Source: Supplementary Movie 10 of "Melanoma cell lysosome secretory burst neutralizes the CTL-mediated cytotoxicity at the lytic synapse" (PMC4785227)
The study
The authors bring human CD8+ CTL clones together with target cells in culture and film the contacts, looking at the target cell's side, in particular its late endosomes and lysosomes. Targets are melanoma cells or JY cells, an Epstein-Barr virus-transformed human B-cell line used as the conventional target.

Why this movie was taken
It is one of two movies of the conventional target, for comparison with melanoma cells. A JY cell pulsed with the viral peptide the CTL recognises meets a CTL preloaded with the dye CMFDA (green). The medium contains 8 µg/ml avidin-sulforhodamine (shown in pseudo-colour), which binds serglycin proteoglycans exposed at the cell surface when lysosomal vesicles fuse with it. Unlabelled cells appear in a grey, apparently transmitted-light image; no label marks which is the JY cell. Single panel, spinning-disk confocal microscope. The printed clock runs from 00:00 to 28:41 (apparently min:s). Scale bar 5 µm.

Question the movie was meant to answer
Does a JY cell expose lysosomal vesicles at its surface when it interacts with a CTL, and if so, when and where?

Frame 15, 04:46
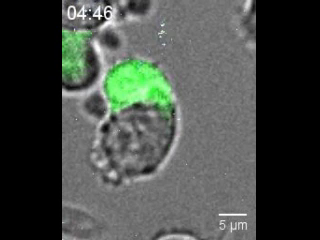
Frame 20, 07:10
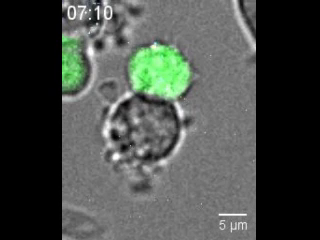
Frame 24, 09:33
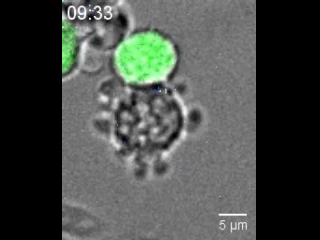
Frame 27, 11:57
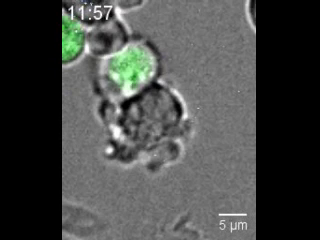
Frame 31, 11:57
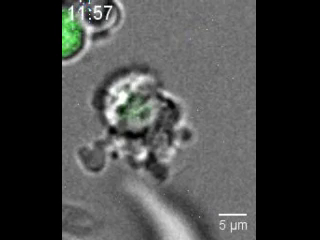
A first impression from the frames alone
Target fills with coarse, vacuole-like bodies just before full blebbing, then loses them. Seen: at frames 12-14 the target interior is fairly fine-grained. By frames 17-24 it holds many pale round bodies, roughly 1-2 µm across, with dark outlines. At frame 27 the interior is smooth again while blebs grow and merge. The notes treated this only as coarser texture. Established: in other work, perforin makes target cells internalise wounded membrane and form enlarged endosomes that later rupture and release granzyme. Inference: the order (synapse, enlarged bodies, their loss, massive blebbing) would suit that route. It would also offer a membrane-repair response that avidin cannot see: endocytosis instead of lysosome exocytosis, which might explain a JY cell that is hit yet shows no lasting avidin signal. Mitochondrial swelling, ER vacuolation and focus change are real alternatives.

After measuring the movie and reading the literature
Coarse texture in attacked cell is probably blebs
In both filmed B-cell targets that bubbled under killer T cell attack, the cell body turned coarse once bubbling began, and the lumps are more likely surface bubbles seen face-on than a special set of internal vacuoles, although no focus stack or marker tests this.

What cannot be tested comes first: there is no focus stack, membrane dye or endosome marker, and no perforin or bleb block. The films show when the texture changes, not what the pale bodies are.

When a killer T cell attacks this JY cell, the target rounds up and blebs. The first reader saw pale bodies fill it just before full blebbing and then vanish, and suggested perforin-made endosomes.

The coarsening is real. Interior texture rises unevenly, about two-fold from frame 12 to 24, while background and a stationary ghost stay steady. It is a rise in contrast, not in number or size of bright spots, and almost half of the frames are duplicates. Small rim blebs already exist at frames 14-15, before the strongest texture. The clearing is one distinct image, taken as the T cell leaves the optical section (green area 2462 pixels at frame 24, 12 at 31, 2545 at 36), so true loss cannot be told from tilting.

The pairing of coarse texture and blebbing holds in 2 of 2 JY cells that blebbed under attack. In Movie 9 rim beads and beads over the cell body appear together at frames 58-60, look alike and coarsen together. At frame 60 they are stronger near the edge, but by frame 62 the centre matches it, and the main movie shows no edge-first pattern. The pattern is less stable after blebbing starts in Movie 9 (0.38-0.49 against 0.67-0.84), but in the main movie three pairs of images keep some of it (0.51-0.59). Texture in Movie 9 later falls from 41.5 to 24.0 as large blebs form, still above its smooth state of 8.8. In Movie 1, one JY cell fills with propidium iodide without marked blebbing; no coarse bodies are seen, though weak texture doubles around contact. Melanoma films cannot test this.

I infer that most bodies are surface blebs seen face-on (about 60%), with internal apoptotic change the main rival (about 27%). Perforin-made endosomes are not excluded (about 7%), but nothing here favours them, so they cannot be used to explain the weak avidin signal.

The source paper passages and figures I opened (1, 2, 3, 4, 6) do not describe the texture; the films serve only to show weak avidin signal. The nearest paper opened, PMC6994697, already describes label-free image change with blebbing death. What remains is a two-cell example, of low interest. A z-stack with a membrane dye and an endosome marker would settle it.

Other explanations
1. Internal vacuolation or condensation (ER or mitochondrial swelling, chromatin clumping) accompanying blebbing: about 27%. For: texture reaches the cell centre, partial persistence in the main movie, small rise in Movie 1. Against: onset with rim beads in 2 of 2 cells, edge-first at f60 in Movie 9, no rise in peak number. Pattern change also fits moving organelles or rotation, so turnover does not separate it from blebs.
2. Perforin-induced enlarged endosomes that rupture (the reader's idea): about 7%. For: minutes after CTL contact; texture eventually falls in both JY cells; weak rise in Movie 1 around contact. Against: strongest texture follows the first blebs; the falls coincide with tilting (main) or large-bleb formation (Movie 9, texture width about 1.4 to 2.0 um); no coarse bodies seen in the PI-filled JY cell up to 10:43. Synapse-side onset was not measured. No marker.
3. Focus or section change for the whole rise and fall: about 6%. For: Movie 9 itself had SD 17 in pre-bleb images f32-34, falling to 8.8 by f56 as shape and focus changed; the ghost falls slightly at f27. Against: CTL area is 2228-2840 px during the rise, background and ghost are steady, and rim blebs appear together with it in both cells. Focus or section is a good explanation of the f27 fall alone.
4. Display scaling or duplicated frames: not a cause of the rise (steady background; duplicates identified).

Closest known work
Nearest opened: PMC6994697, label-free phase imaging of dying cells: rounding, then intense membrane blebbing ('dance of death') with large frame-to-frame pixel change. Same: label-free intensity change accompanies blebbing. Differs: drug-treated prostate lines, no CTL, no question of interior bodies. What is left: only that two JY cells attacked by CTL show it, with an untested face-on reading.
PMC4785227 (opened): source paper; same movies, other question.
PMC8410835 (opened): perforin-dependent sublethal damage by CTL; returned passages describe no vacuole-like bodies.
PMC8302442 (opened): 4D CTL killing; no bleb or vacuole passage returned.
PMC11850619 (opened): perforin and acid; no match for bleb or endosome.
PMC12384366 (abstract only): label-free apoptosis with contraction and blebbing in HeLa.
Papers on perforin-enlarged endosomes were not found by the searches; they remain a lead from memory.

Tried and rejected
Withdrawn from my first version: 'no loss in Movie 9' (SD falls from 41.5 at f72 to 24.0 at f79), 'texture stays 8-10 in Movie 1' (4.8 at f1, 7.1-8.2 at f11-44) and 'turnover within 48 s' (partly contradicted in the main movie). Peak number and texture width did not rise in the main movie, so 'more' or 'bigger' bodies was dropped. The first background measure (about 18) included the black border and was replaced. The top-left target is cut off by the frame. A first Movie 9 crop missed the cell (redone). Rotational registration lifts the chance level to 0.29-0.45 in the main movie. Untouched JY in Movie 3 gave SD 9-14 on a mean of 72-83, in another display scale, so it is no quantitative control. Disk centres were set by hand. The ghost value 23.5 at f3 is probably another cell entering that region.

